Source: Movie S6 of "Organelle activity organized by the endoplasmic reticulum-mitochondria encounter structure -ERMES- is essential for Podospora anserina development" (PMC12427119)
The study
ERMES tethers the endoplasmic reticulum (ER) to mitochondria. The authors image organelles in living hyphae of wild type, a thermosensitive mutant of the ERMES gene MDM10 (mdm10-1), and strains lacking ER-shaping proteins.

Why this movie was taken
It follows the ER-shaping reticulon RTN1, tagged with GFP at its own locus (green), in a leading hypha at the colony edge, probably at 27°C. In wild type, RTN1 is known to mark peripheral ER, apical ER domains and the Spitzenkörper, a vesicle-collecting body at the growing tip. The strain is most likely deleted for YOP1, another ER membrane-curving protein (if this is Movie S7, it also carries mdm10-1). Live confocal imaging; top panel GFP, bottom panel GFP over bright field. The tip points right. The printed clock, read as min:s, runs from 0 to 04:59 over 467 frames (about 0.6 s apart). Each panel has a scale bar; its length is not stated.

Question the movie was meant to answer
Where is RTN1-GFP in the tip region of this strain, and how does its distribution behave over time?

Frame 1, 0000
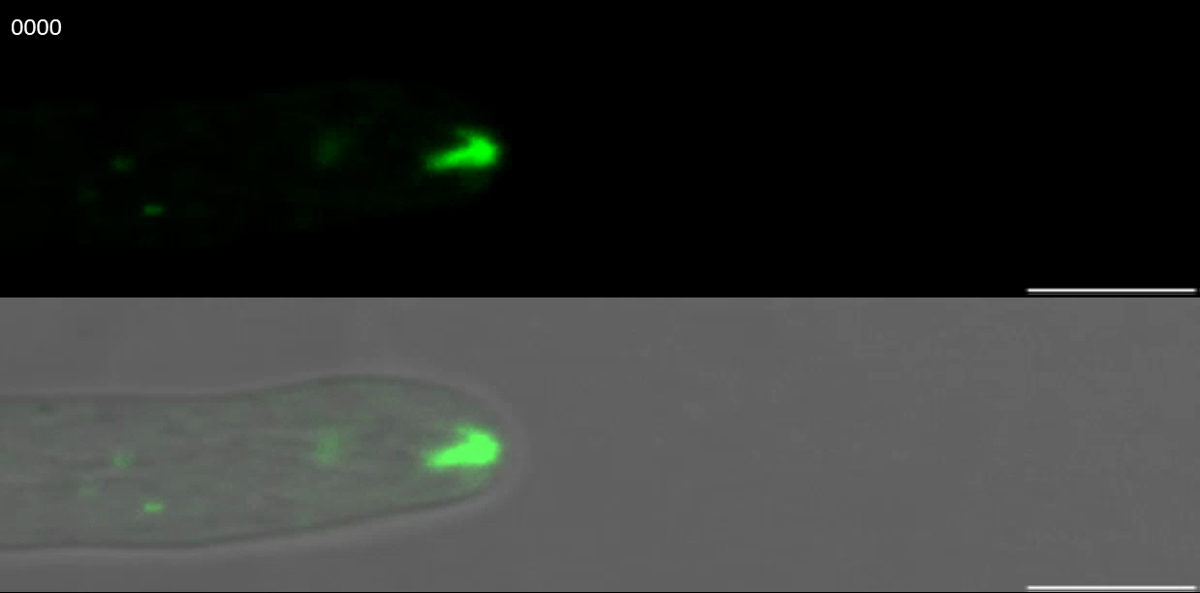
A leading hypha of Podospora grows only at its tip. Motors carry secretory vesicles forward along the cytoskeleton, the Spitzenkörper collects them just behind the apex, and their fusion there adds membrane and wall-building enzymes. The ER extends into this zone, and RTN1 helps shape it: reticulons insert hairpins into the membrane and stabilise highly curved tubules and sheet edges, a job shared with YOP1. In wild-type Podospora, RTN1 marks apical ER patches and a discrete punctum in the Spitzenkörper core, and without YOP1 the apical patches seen with a luminal ER marker become virtually undetectable [PMC8546617]. With YOP1 probably deleted, the movie asks whether RTN1 still reaches its usual places and stays there.

At the start, RTN1 is strongly polarised. Most of the RTN1-GFP sits in one intense mass at the extreme apex, where the Spitzenkörper is expected, but it trails back into the cytoplasm as an uneven, forked wedge rather than forming a compact spot. That trailing part could be apical ER gathered behind the Spitzenkörper, or an abnormal RTN1-rich membrane cluster; GFP alone cannot separate these. Behind it lie a faint diffuse patch and a few small puncta, while the peripheral ER is barely detectable, perhaps partly because the display is scaled to the bright tip. The tapered, smoothly domed apex suggests a polarised, intact cell, but only later frames can show whether it is elongating.

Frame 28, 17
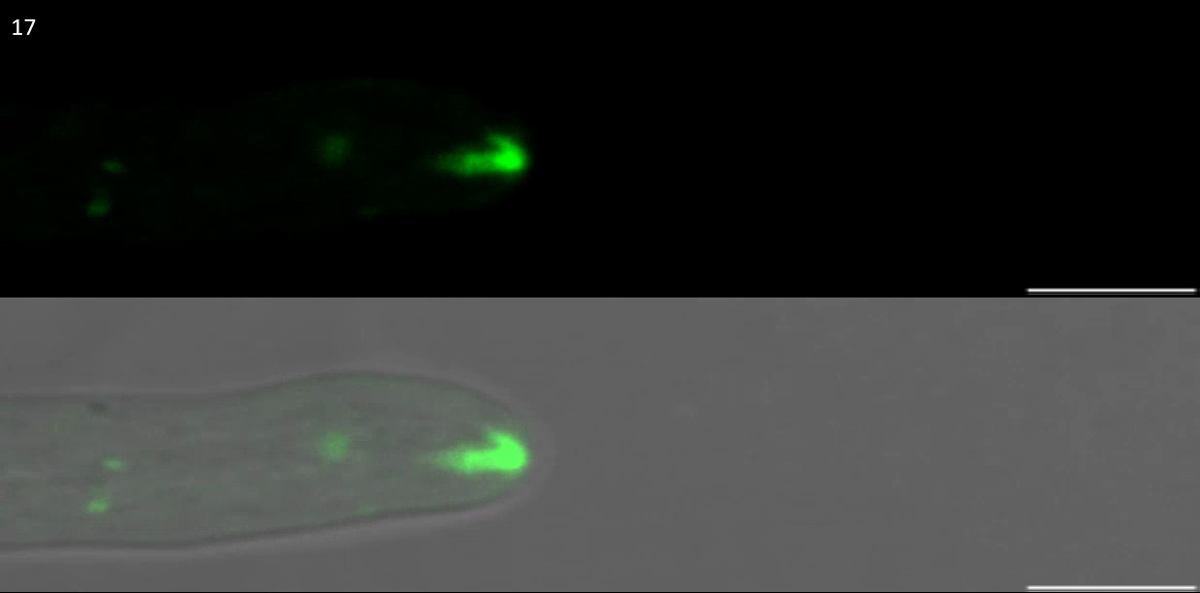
The hypha is elongating, and its RTN1-rich apical mass travels with the tip. The cell and the medium around it slide slowly rearward together, so measured against its own older wall the apex extends by nearly a quarter of the scale bar in 17 s, while the flank behind it holds its shape, as expected if new wall is added only at the tip. The diffuse RTN1 patch follows at only a little over a third of the apex's pace and so falls behind, which suggests that the apical pool is retained by the growth machinery rather than dragged along by the cytoplasm.

The apical mass also remodels within seconds: its arms shift, the tail straightens along the growth axis, and a brighter head stands out at the front. This favours pliable membrane, perhaps apical ER behind the Spitzenkörper, over a rigid aggregate.

Farther back, one punctum moves away from the tip in bursts and pauses while its neighbour barely moves. That argues against bulk flow and probably reflects motor-driven transport, though what the punctum is remains unknown.

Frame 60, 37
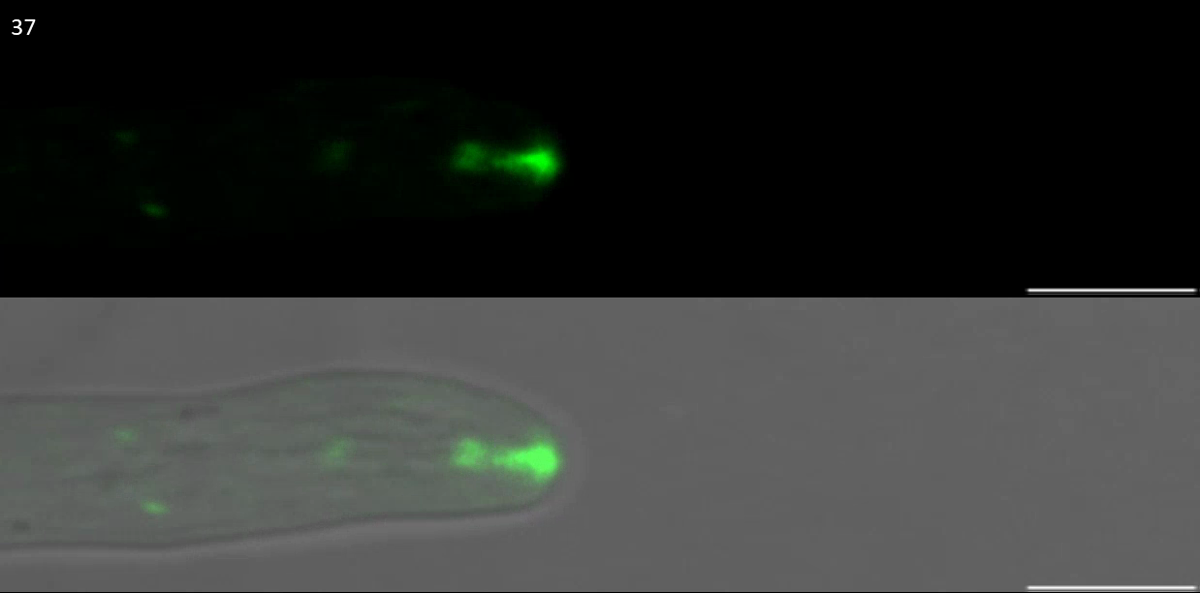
The hypha keeps extending at about the same pace, just over a quarter of the scale bar in 20 s relative to its older wall, while its RTN1-rich apical pool splits into two linked domains. By clock 24 the forked arms have drawn into a compact head at the apex with a tail behind. The head then advances with the tip, but the rear of the tail follows at well under half that pace and gathers into a second clump, joined to the head by a thinning bridge. This fits a Spitzenkörper-associated pool pulling ahead of RTN1-rich membrane, perhaps apical ER, that lags behind it, though GFP alone cannot identify either part. The older diffuse patch also creeps tipward more slowly than the apex and may have arisen the same way, which is a guess.

The lower rear punctum jitters, then runs tipward faster than the apex grows, so the puncta move both ways overall. A dark, unlabelled granule also travels tipward, so forward flow may contribute, but the punctum's uneven motion still suggests motors.

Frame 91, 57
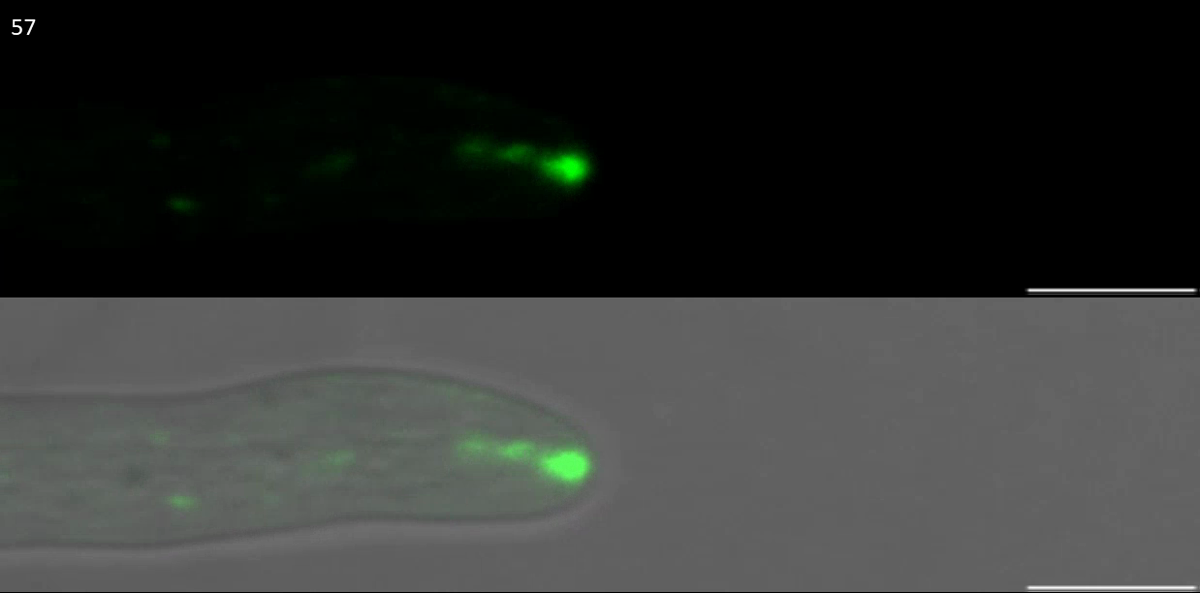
The apical RTN1 pool resolves into a compact head and a softer chain behind it. The tip keeps its pace, extending by about a quarter of the scale bar relative to its older wall. The bridge was not simply thinning, as I suggested: it fills in by clock 47, bows toward one flank at 51, and shows a gap beside the head at 54. By 57 the rear material is strung out as two beads, the front one again almost touching the head. Such reshaping suggests flexible ER that stretches and reconnects, though a tubule leaving the focal plane could also make the gap. The rounded head fits a Spitzenkörper-associated pool.

Both rear puncta and at least one dark granule move tipward overall. The puncta advance unevenly, but they share a step between 44 and 47, so forward flow is more plausible than I first allowed. The chain's rear end and the older patch, now fainter, also drift tipward past the flank, but at well under half the apex's pace. They therefore lag without being fixed to the wall, and slow forward flow or a loose link to the ER network could carry them.

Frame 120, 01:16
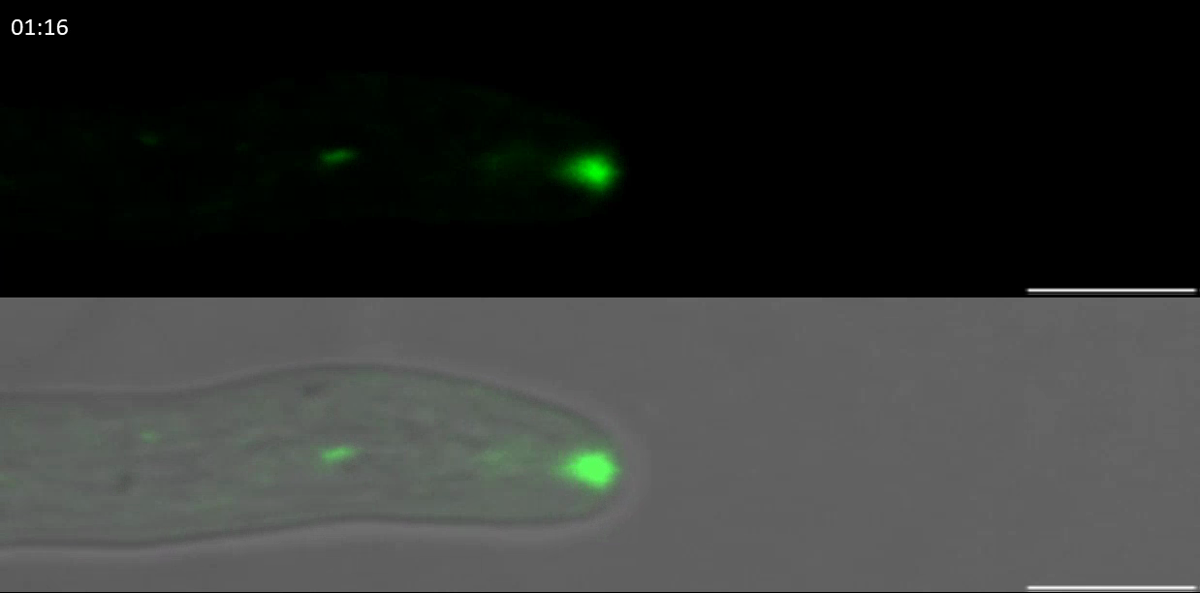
The apical RTN1 pool contracts to one dominant mass while the domains behind it reorganise separately. By 01:01 the front bead lies against the head. Over the next five seconds the chain smears into a forked haze, then leaves a dim cloud near where its rear end lay. Some membrane probably joined the head, while the rest may have spread through the ER or left the focal plane. The head keeps a short tail and the hypha extends by nearly a quarter of the scale bar relative to its older wall, so growth does not depend on the chain staying visible.

The older patch was not steadily fading, as I implied: by 01:04 it is a bright, compact rod that jitters but makes little headway, suggesting that RTN1 membrane locally condensed or moved into focus.

At about 01:06 the lower rear punctum lurches away from the tip by about a third of the scale bar in under a second and dims. By 01:08 a much fainter body sits near its earlier place and drifts tipward, so it may have recoiled back out of focus rather than dissolved, though identity is uncertain. The rear dark granule makes little net progress while one nearer the tip advances, which again favours individual transport over uniform flow.

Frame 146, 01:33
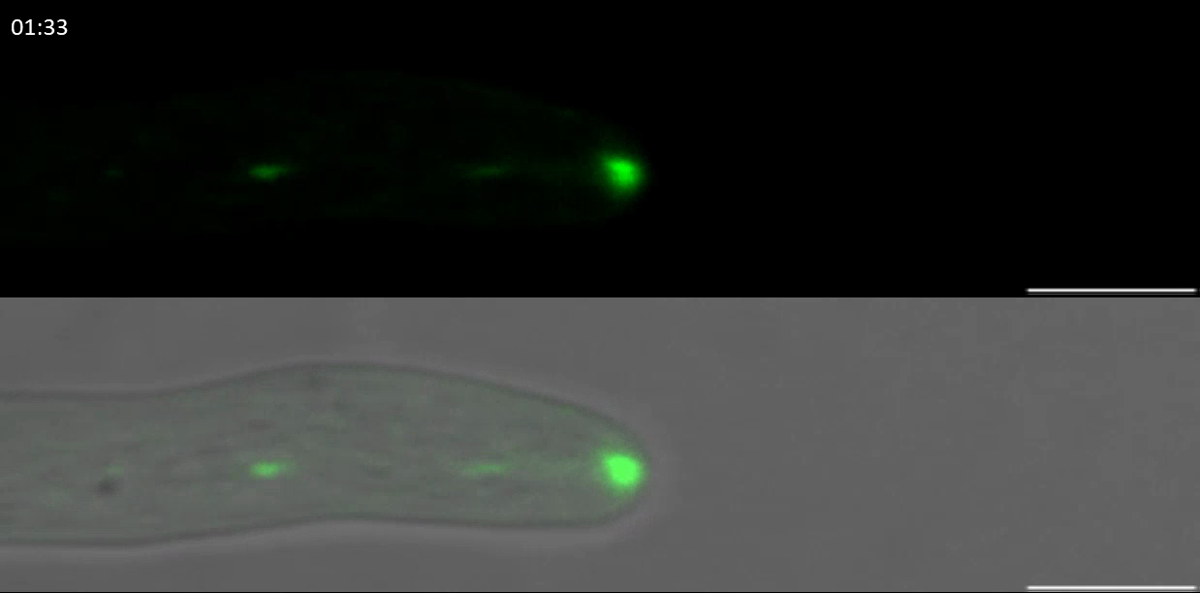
The older RTN1 domain behind the tip breaks from its position. It holds near the same flank until 01:30, then by 01:33 a rod of similar shape lies over a third of a scale bar farther from the apex and closer to the hyphal axis. It is probably the same rod, so whatever held it there was temporary. The rear punctum shifts away from the tip in the same seconds, by roughly two-thirds as far, while the dark granule, which had only been carried along with the wall, does not join that jump. This argues against uniform backflow and favours recoil of a shared ER strand, or motors pulling both bodies at once.

Nearer the apex, the dim cloud condenses from about 01:27 into a streak along the axis, faintly threaded toward the head. That supports my guess that lagging RTN1-rich membrane gathers into such rods. The head meanwhile loses its short tail, becomes compact and advances with the apex by just over a fifth of a scale bar relative to the older wall, so the rod's departure leaves apical RTN1 retention and growth undisturbed.

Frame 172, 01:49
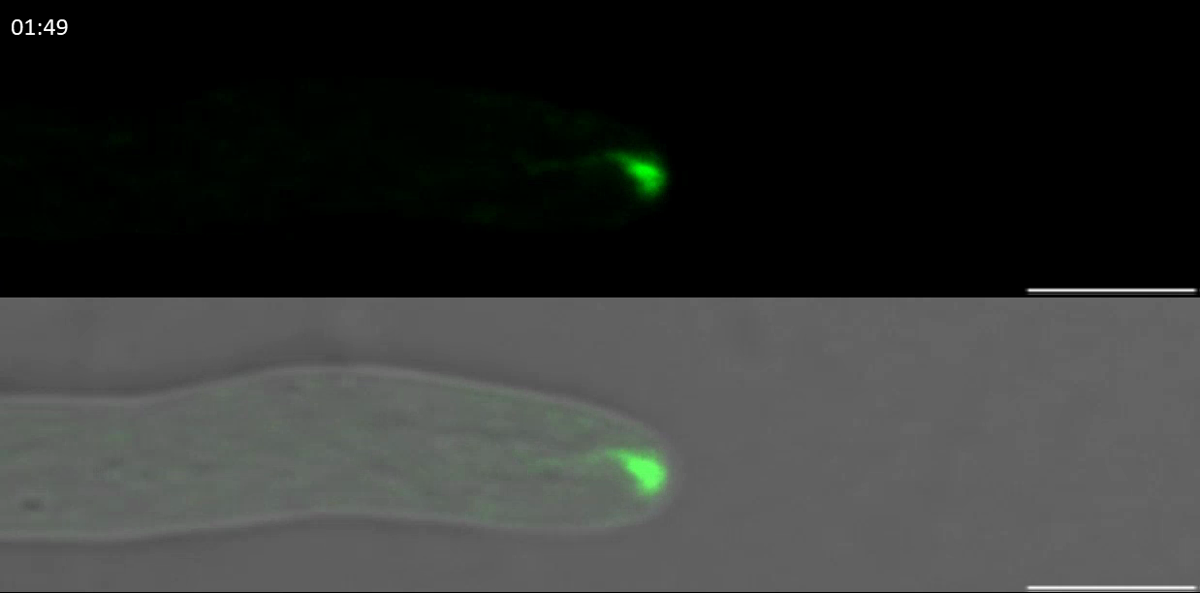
The tip keeps its RTN1 pool and extends by about a fifth of a scale bar relative to its older wall, but a focal shift between 01:44 and 01:47, seen as reversed contrast at the hyphal edge, limits the comparison. The head's dimming up to 01:44 and abrupt brightening afterwards are therefore weak evidence for RTN1 loss and recovery. In the new plane the apical pool is a hooked mass continuous with a thin strand running rearward, probably an ER tubule or sheet edge. The tail that I said was lost by 01:33 may simply have been out of focus.

Before the shift, the axial streak shrinks to a spot and slips rearward by about a fifth of a scale bar, so it too is not firmly anchored. The farther rod first lunges on by over a quarter of a bar and briefly appears as two pieces. From then to about 01:42 it and the rear punctum creep back tipward in parallel, each by about a third of a bar. Their shared retreat and return suggest a common, elastic link such as an ER strand, while the streak's opposite slip rules out uniform flow. All three drop from view at the refocus, so their fate is unknown.

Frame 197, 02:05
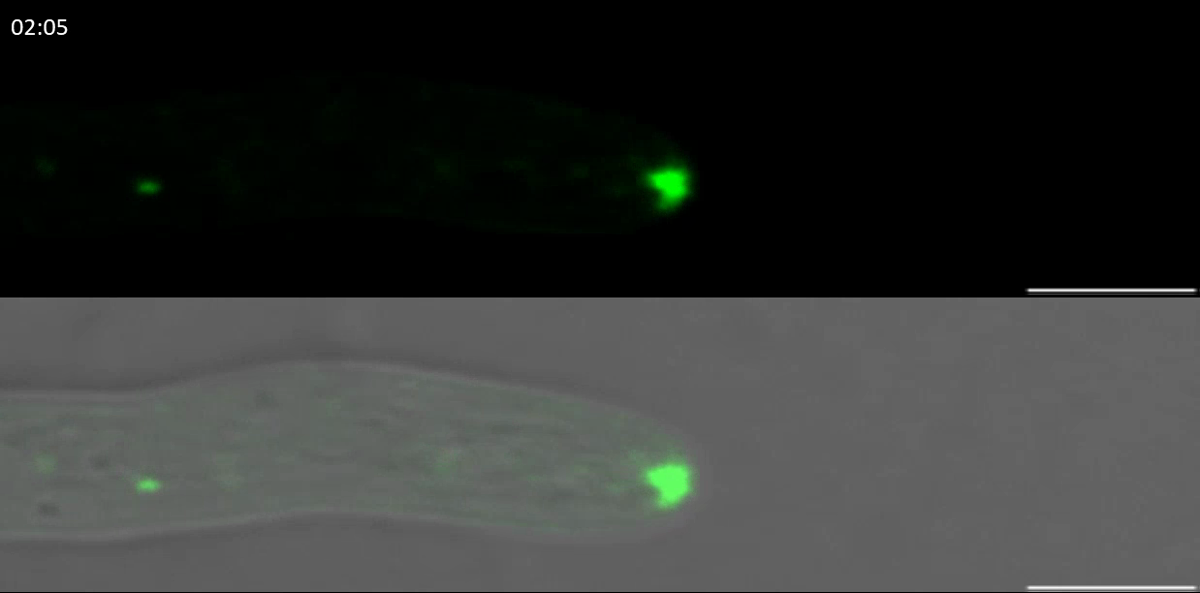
The hypha keeps its RTN1-rich pool at the growing apex while changing that pool's shape, and it extends by just over a fifth of a scale bar relative to its older wall, close to its earlier pace. By 01:52 the hooked mass looks like a compact head. A faint beaded thread, probably an ER tubule or sheet edge, runs rearward from it, is visible until about 02:00, then fades. By 02:05 the head is lobed, with a spur toward one flank. Bright-field edge contrast is still changing, so focus may explain part of this, but the pool clearly lasts through growth.

Farther back, two RTN1 bodies return to view, so their absence at the refocus need not mean they dissolved; whether they are the earlier rod and punctum is uncertain. Both step rearward by similar amounts between 01:58 and 02:00. The tipward one then travels farther back alone, becoming brighter and elongated, before reversing slightly by 02:05. The shared step could be flow or a pull through connected ER; the solo run and reversal again favour motors.

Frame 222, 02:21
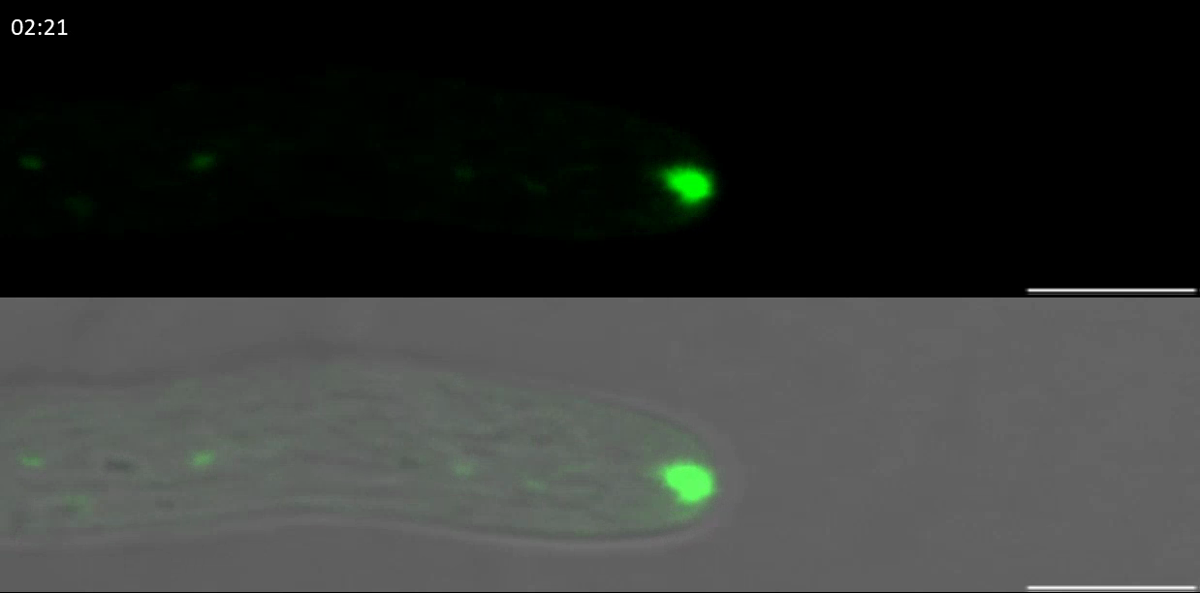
The growing tip gathers its RTN1 pool into a tighter mass as it elongates. The side spur gradually shrinks, and by 02:21 the pool is a compact oval with a short rearward point, while the apex extends by about a fifth of the scale bar relative to the older wall. Retracting or reorienting apical ER could explain this, but edge contrast shifts again after about 02:13, so focus may contribute.

Farther back, the brighter RTN1 body runs tipward by over a third of a scale bar within 3 s, then moves back and forth without further net gain. The rearmost punctum shares its small rearward and forward steps between 02:08 and 02:13. Between 02:16 and 02:21, however, the two approach each other and then separate, while a dark granule between them hardly moves. Uniform flow cannot produce that; motors pulling in opposite directions, or ER strands under changing tension, probably can. The brighter body's dimming from 02:16 coincides with the focus change, so RTN1 loss is not established.

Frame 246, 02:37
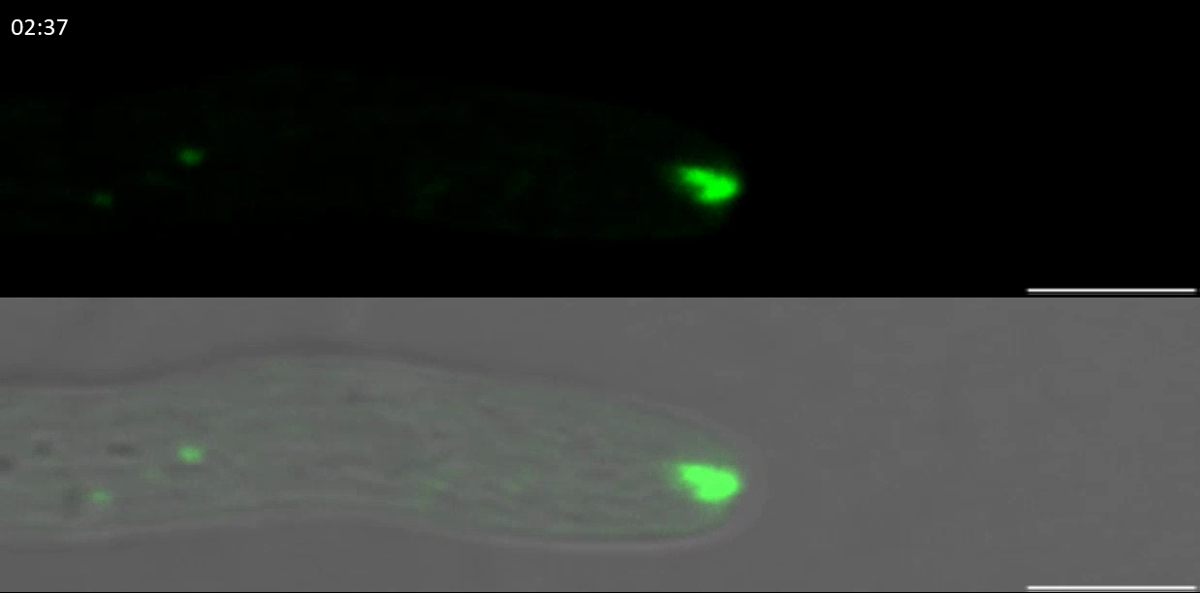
The apical RTN1 pool stays with the growing tip but stretches again, so the tight oval at 02:21 was a passing state. Its front advances with the apex, which extends by just over a fifth of the scale bar relative to the older wall, while its rear edge moves less. The pool first tilts toward one flank, aligns with the growth axis by 02:32, then opens into a forked wedge at 02:37. This fits a Spitzenkörper-associated front pulling forward on flexible apical ER, and the fork recalls the first frame, suggesting that the membrane cycles between compact and spread forms.

Farther back, a dim, diffuse RTN1 body near one flank sharpens and from 02:27 runs tipward by about a fifth of the scale bar, roughly twice as fast as the tip grows. The brighter body only shuttles, with no clear net travel along the wall, and from 02:34 to 02:37 the two move in opposite directions, again favouring separate motor-driven or ER-tension forces. The rearmost punctum fades by 02:32, as do faint patches midway to the tip; a focus drift could explain both.

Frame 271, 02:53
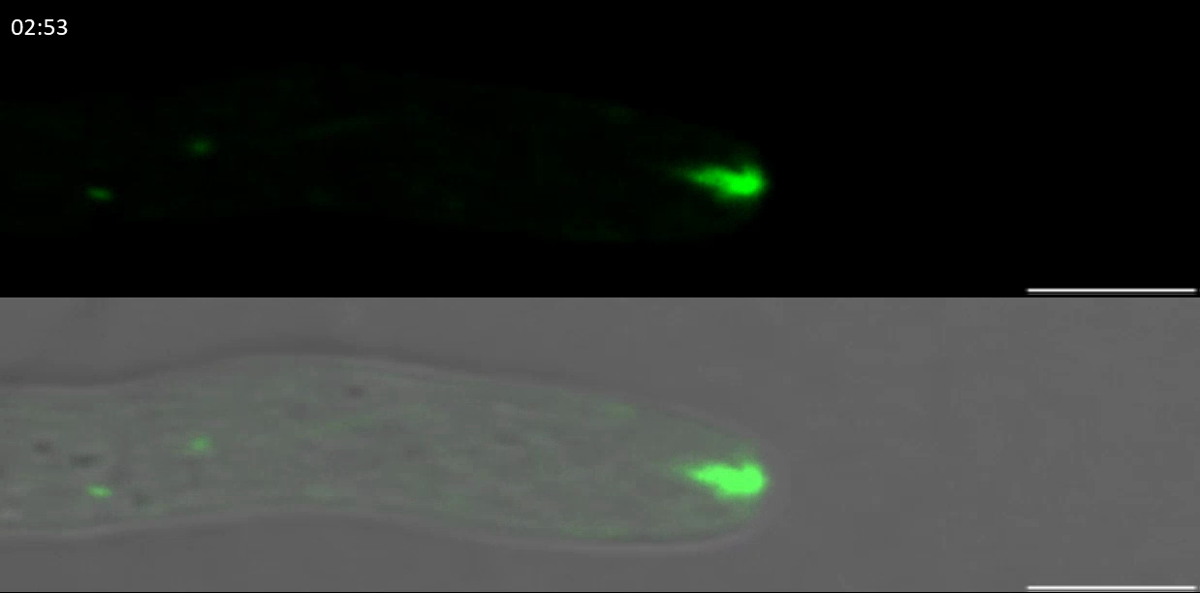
The Podospora hypha keeps its RTN1 pool at the growing apex, and the membrane's fork closes as the cell extends by just over a fifth of the scale bar relative to its older wall. The two arms are most distinct at 02:39, merge by about 02:46, and by 02:53 form a rounded head with a tapering tail. The tail's rear end moves tipward much more slowly than the front, so the pool lengthens. This again fits RTN1-rich membrane, perhaps apical ER, stretched behind a Spitzenkörper-associated head.

Farther back, both RTN1 bodies slip rearward together by about a sixth of the scale bar by 02:39, and nearby dark granules appear to shift too, while the apex does not. A brief pulse of cytoplasmic flow, or recoil of a shared network, explains this better than separate motors, so I gave local flow too little weight earlier. From 02:45 to 02:50 the bodies part: the tipward one advances while its neighbour retreats, so individual forces still act. The tipward body's dimming may reflect focus.

